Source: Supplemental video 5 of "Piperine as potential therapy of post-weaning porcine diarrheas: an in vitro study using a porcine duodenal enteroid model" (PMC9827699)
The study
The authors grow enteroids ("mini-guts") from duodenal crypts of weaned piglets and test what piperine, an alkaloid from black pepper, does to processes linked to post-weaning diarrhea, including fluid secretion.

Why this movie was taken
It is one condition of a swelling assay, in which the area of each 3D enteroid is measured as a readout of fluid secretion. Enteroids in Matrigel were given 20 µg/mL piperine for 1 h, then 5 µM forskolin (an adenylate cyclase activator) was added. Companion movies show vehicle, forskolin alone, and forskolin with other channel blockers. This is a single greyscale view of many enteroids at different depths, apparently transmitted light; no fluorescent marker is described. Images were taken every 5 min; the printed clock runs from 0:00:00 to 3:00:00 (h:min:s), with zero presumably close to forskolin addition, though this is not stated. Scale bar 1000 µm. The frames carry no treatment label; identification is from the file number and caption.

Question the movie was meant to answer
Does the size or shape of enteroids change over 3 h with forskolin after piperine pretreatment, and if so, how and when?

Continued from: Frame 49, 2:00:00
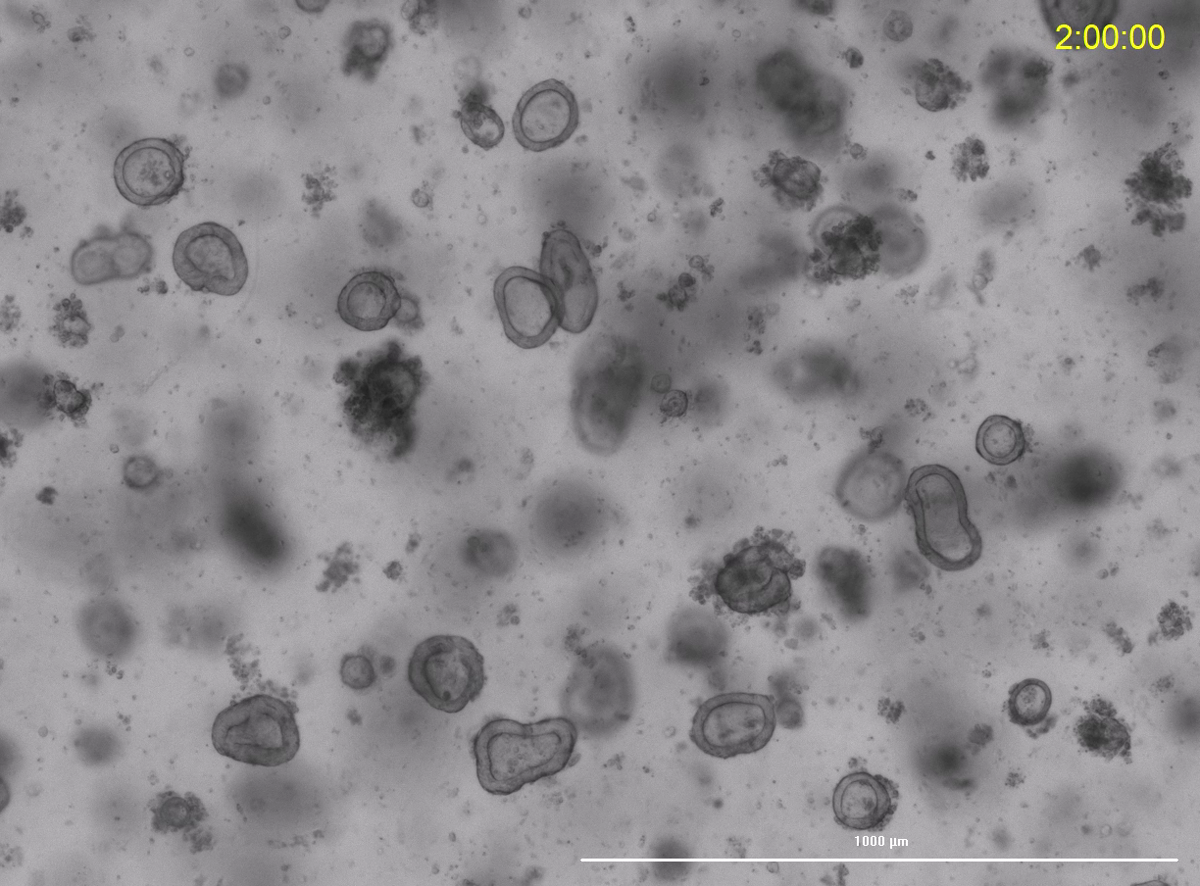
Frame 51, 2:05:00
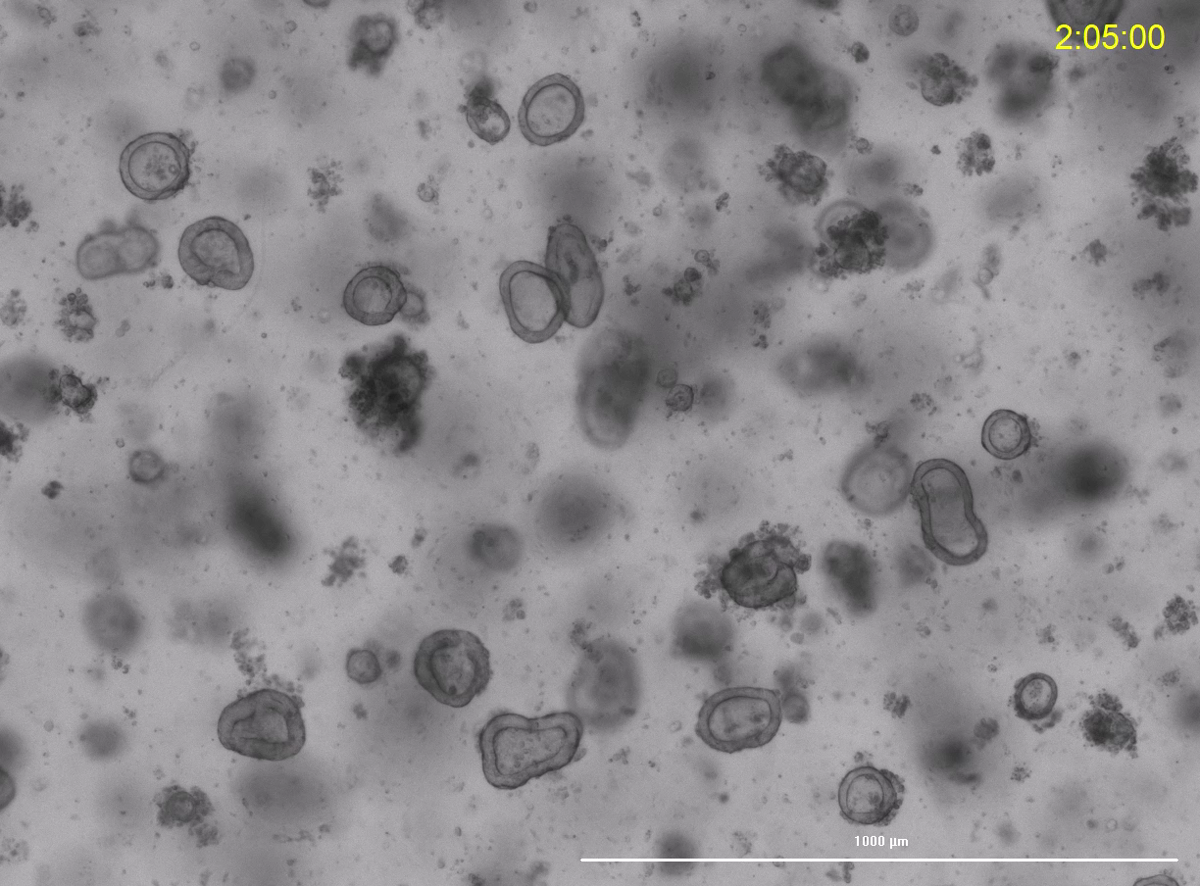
The enteroids show no measurable change in area over these five minutes, so inflow and loss nearly cancelled or the gain was too small to detect. One short interval cannot tell a real pause from slow filling. The bilobed enteroid keeps its waist, its small round neighbour stays about 85 µm across, and the oval one lower in the field keeps its probable shed cells in place. All shift with the ragged clumps by roughly 13 µm, which is drift.

The walls look the same as at 2:00, so the cells themselves show no obvious volume change. Secreting epithelial cells lose potassium and chloride, and shrink if NKCC1 does not replace them. Steady walls would fit either balanced uptake and exit or little ion traffic at all, as expected if piperine limits K+ exit. A cell volume change of a few percent would be invisible here, so this cannot choose between them.

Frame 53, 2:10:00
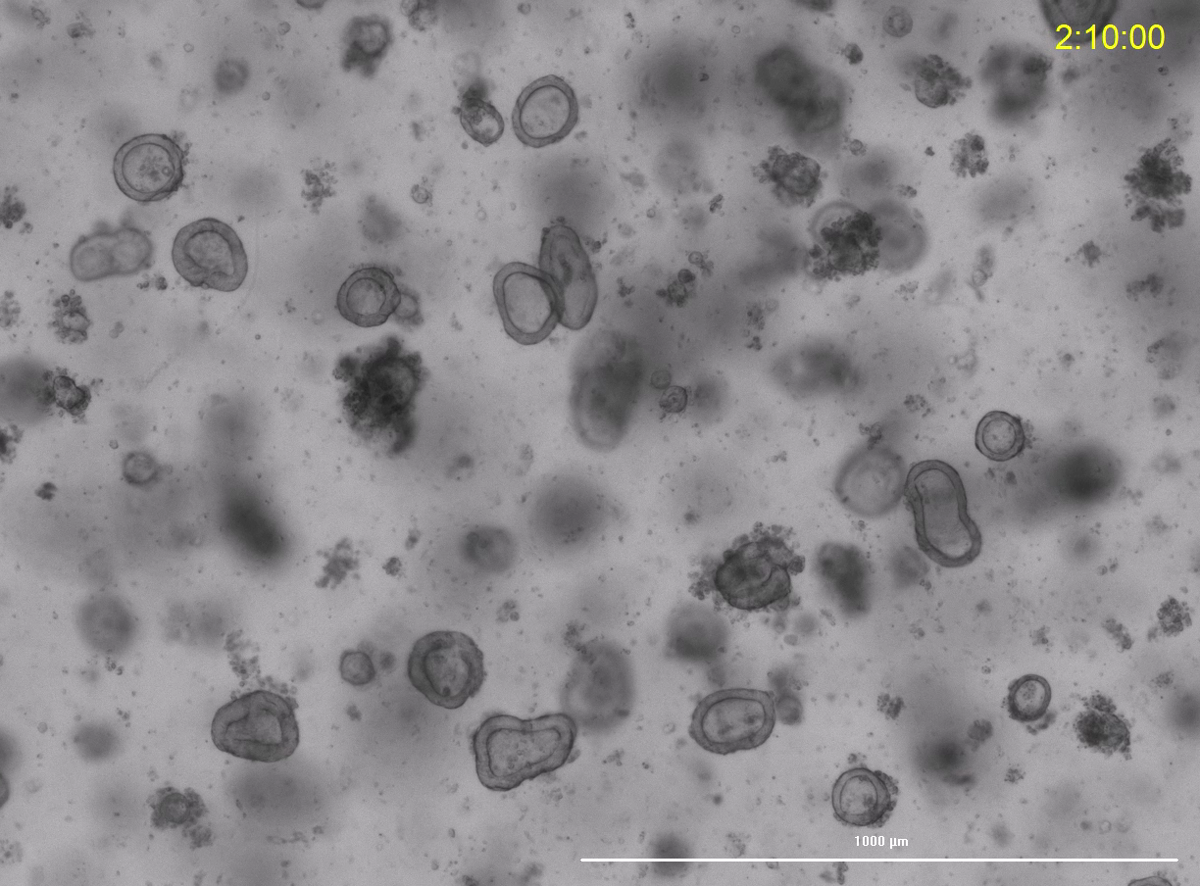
The enteroids gain about 0.5% in outlined area over these five minutes, so slow filling has not yet stopped. The round, poorly filled enteroid keeps its thick wall and angular lumen, with the probable shed cell at the same spot on its lining. The saddle-shaped one keeps its shallow inward bend and the bilobed one its waist. All shift with the ragged clumps by roughly 11 µm, which is drift.

Growth has nevertheless slowed since the first hour. No washout is described, so forskolin has probably been present throughout. A fading cAMP signal would then require the cells to break cAMP down faster, for example through phosphodiesterases, or the drug to lose activity. A restraint downstream of cAMP, such as piperine limiting K+ exit, needs neither and remains a reasonable guess; so does a wall or gel that resists more as it stretches. This interval does not test them, because cAMP, channel activity and pressure are not measured.

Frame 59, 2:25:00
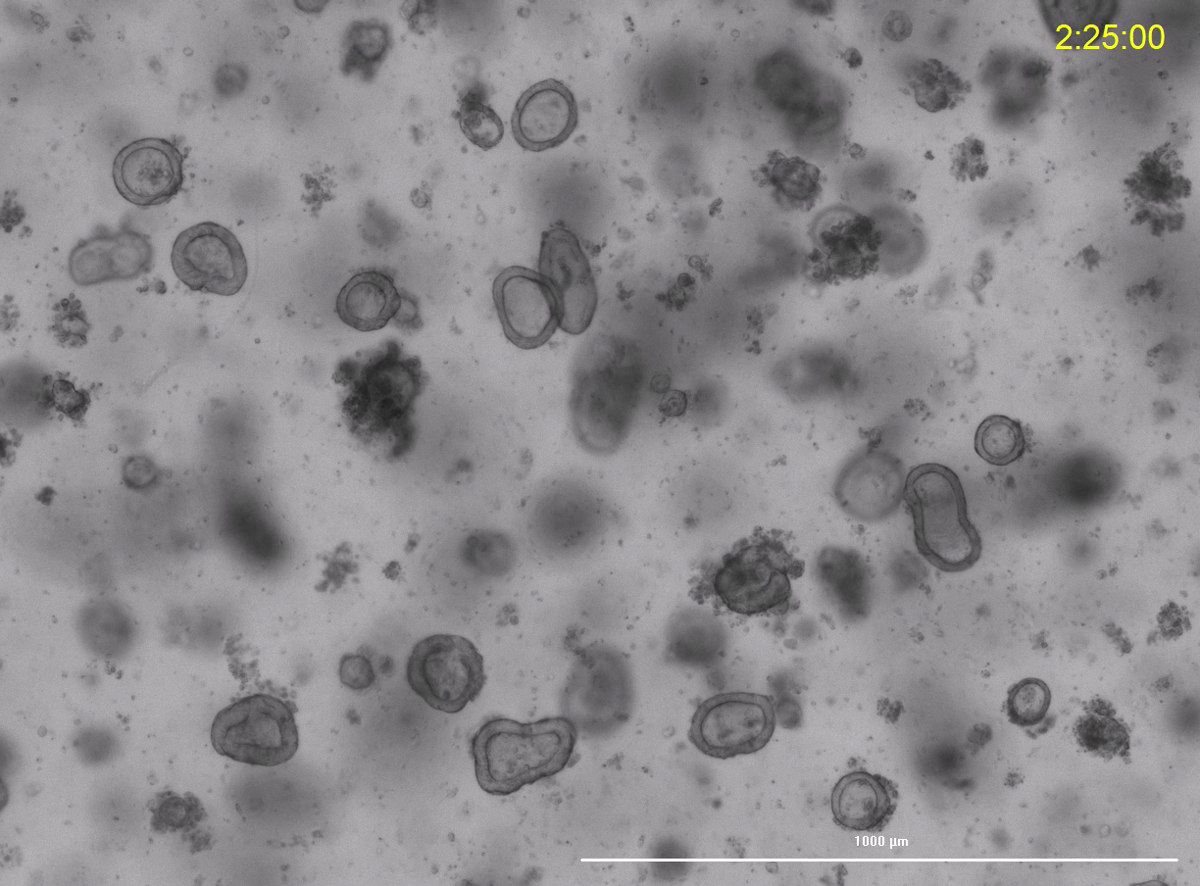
The enteroids add only about 1% in outlined area over these fifteen minutes, roughly a quarter of what they gained in the fifteen minutes before 1:10, so filling is slowing toward a balance. The bilobed enteroid lengthens slightly and keeps its waist, its small round neighbour is about 87 µm across, and the round, poorly filled one keeps its angular lumen with the probable shed cell in place. In the enteroid with older luminal debris, the small round body has moved off the wall to lie beside the debris, as expected if it is detached. The shared shift of about 6 µm is drift.

If piperine merely delayed the response to forskolin, a late burst should follow as the block wore off, but none has appeared by 2:25. A lasting restraint fits better, such as persistently limited K+ exit, though the background does not say that piperine stayed in the medium. A naturally small forskolin response in these enteroids would look the same, so the forskolin-alone movie remains the test.

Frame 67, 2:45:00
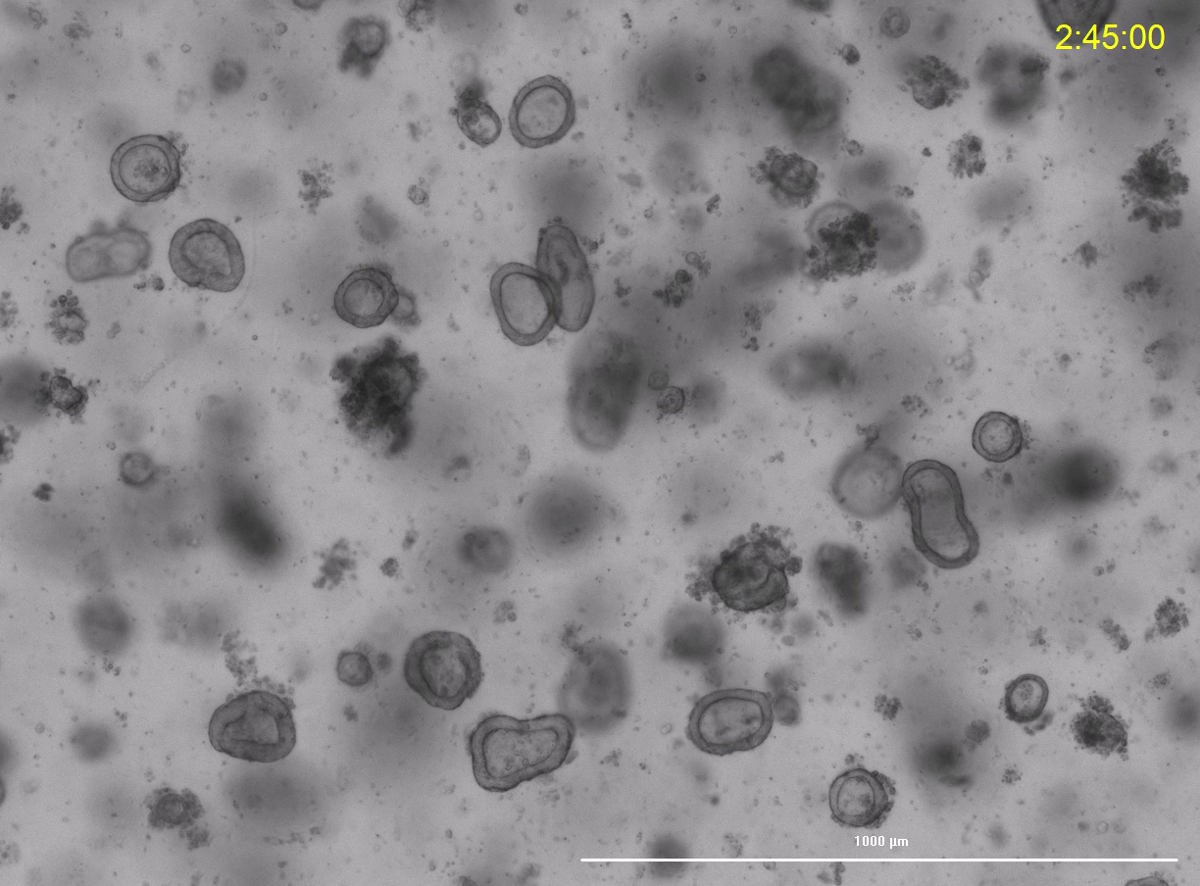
The enteroids have nearly stopped swelling: outlined area rises by only about 0.5% on average over these twenty minutes. Inflow and loss are now close to balance after slowing steadily since the first hour. The bilobed enteroid holds its length of about 195 µm and its waist, and the saddle-shaped one keeps a shallow inward bend, while a shared shift of about 7 µm is drift.

The small round enteroid beside the bilobed one shows the deceleration. It widened from about 77 to 81 µm between 0:25 and 0:55, a gain of about 1.2 pL per minute, but only from about 85 to 86 µm between 1:40 and 2:45, or about 0.3 pL per minute. Its wall stays thick, so it has not been stretched to a thin shell. Weak chloride secretion, perhaps from piperine limiting K+ exit, would fit; so would a fading cAMP signal or elastic resistance that finally matches the inflow.

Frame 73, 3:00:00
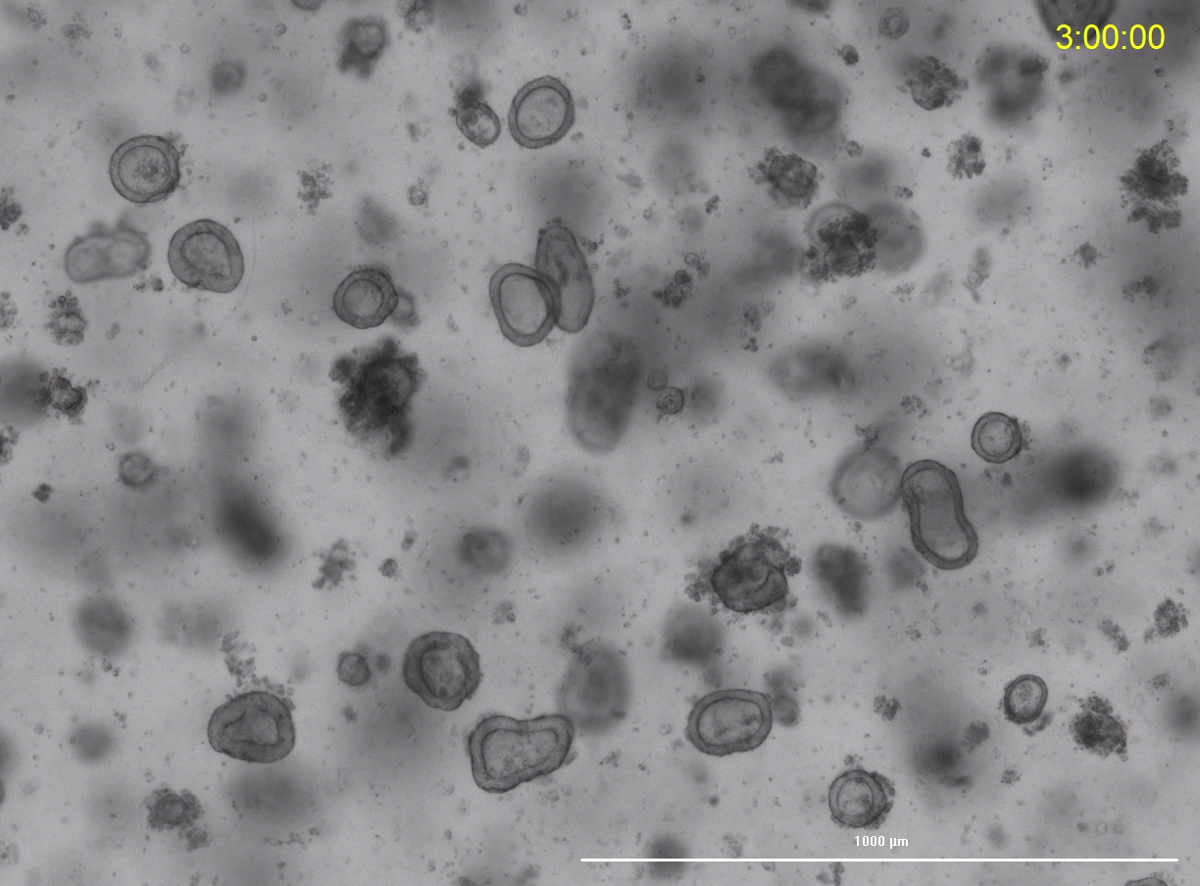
The enteroids end the recording at a near-balance, with no measurable average swelling or shrinkage over these fifteen minutes. The bilobed enteroid keeps its waist, the saddle-shaped one a shallow inward bend, and the round, poorly filled one its thick wall and angular lumen; the small shared shift is drift.

Over three hours, then, these enteroids respond slowly and modestly. Lumens open between about 15 and 25 min, outlines grow fastest from about 20 to 70 min, and growth then tapers until it is hardly detectable by 2:45. About half of the final gain in area comes after 0:55. No late burst appears and no lumen visibly collapses, even where a cell was probably shed, so the epithelium stays sealed. That is what piperine would produce if it limited K+ exit and so weakened the drive for chloride through CFTR. The mechanism remains a guess, and calling the swelling blunted requires larger growth in the forskolin-alone movie.

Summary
Each enteroid is a sealed duodenal epithelium. Forskolin should raise cAMP and open apical CFTR; NKCC1 supplies chloride, basolateral K+ channels maintain its exit, and sodium and water follow into the lumen. Outlines did not grow through 0:15, when the first lumens were just parting; lumens were plain by 0:25.

Outlined area in twelve sharp enteroids then rose by about 3% of its starting value at 0:25, 14% at 0:55, 18% at 1:10, 26% at 2:00 and 29% at 2:45, with almost no gain after that. At 0:00, 0:55, 1:35, 2:00 and 3:00 the bilobed enteroid measured about 152, 168, 183, 189 and 194 µm long. Its small round neighbour widened from about 75 to 81 µm by 0:55 and 87 µm by the end; the later gain averages about 0.5 pL per minute. Walls thinned but stayed thick, roughly 18–25 µm at the end in several. Ragged clumps changed much less, and I saw no rupture or collapse.

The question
Yes: the enteroids swell modestly and gradually, fastest from about 0:20 to 1:10 and tapering to a near-plateau by 2:45. Most of the measured ones gain 17–46% in projected area; two gain only 7–8%. Lumens open first, outlines follow, and waists and bends largely persist. Initial blur makes the total less certain than the later gain.

The companion fields supply the contrast. With forskolin alone, many enteroids become thin-walled by 0:15–0:25; the most cleanly outlined one more than doubled in area by 0:25, and five ended about 1.4 to 3.4 times their starting area, some shrinking and refilling on the way. In vehicle, three trackable enteroids stayed within about 7% and opened no new lumens. Piperine therefore goes with slower, smaller swelling, not none. This is one field per condition, so the size of the effect needs the full data set. Other porcine enteroids also swell rapidly and thin their walls when stimulated by guanylin, and some burst with enterotoxin [PMC8235647]. The target is unresolved: reduced K+ exit remains a guess, and enteroids given CFTRinh-172 with forskolin still ballooned, so these movies do not prove which apical channel carries the chloride.

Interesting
1. The two most elongated enteroids lengthen more than they widen: the narrower touching-pair member grows from about 144 to 183 µm long and 86 to 96 µm wide, and the bilobed one likewise. Less elongated ovals widen at least as much in proportion. Ends may be more compliant, or flanks restrained by actomyosin, Matrigel or a neighbour; tilt could contribute. Test with 3D imaging, softer gel and myosin inhibition.

2. Gains differ several-fold, and starting lumen size does not fully explain it. The open enteroid with shed cells gains about 7%, but a thick-walled, initially slit-like one gains only 8% and others 35–46%. Leak, cell composition or wall stiffness could set the response. The spread is fairly sure, its cause unknown. Test by tracking many enteroids with luminal dextran and CFTR staining.

3. Cells are probably shed during filling. In the open enteroid a dark body bulges from the lining from 1:20, a round body about 10 µm across sits at the wall by 1:40, and by 2:25 it lies beside the luminal debris. The lumen never collapses, so neighbours probably close the gap, yet this enteroid stops enlarging at about the same time, perhaps through a small leak. The sequence is clear, its identity is not. Test with caspase and membrane dyes plus luminal dextran.

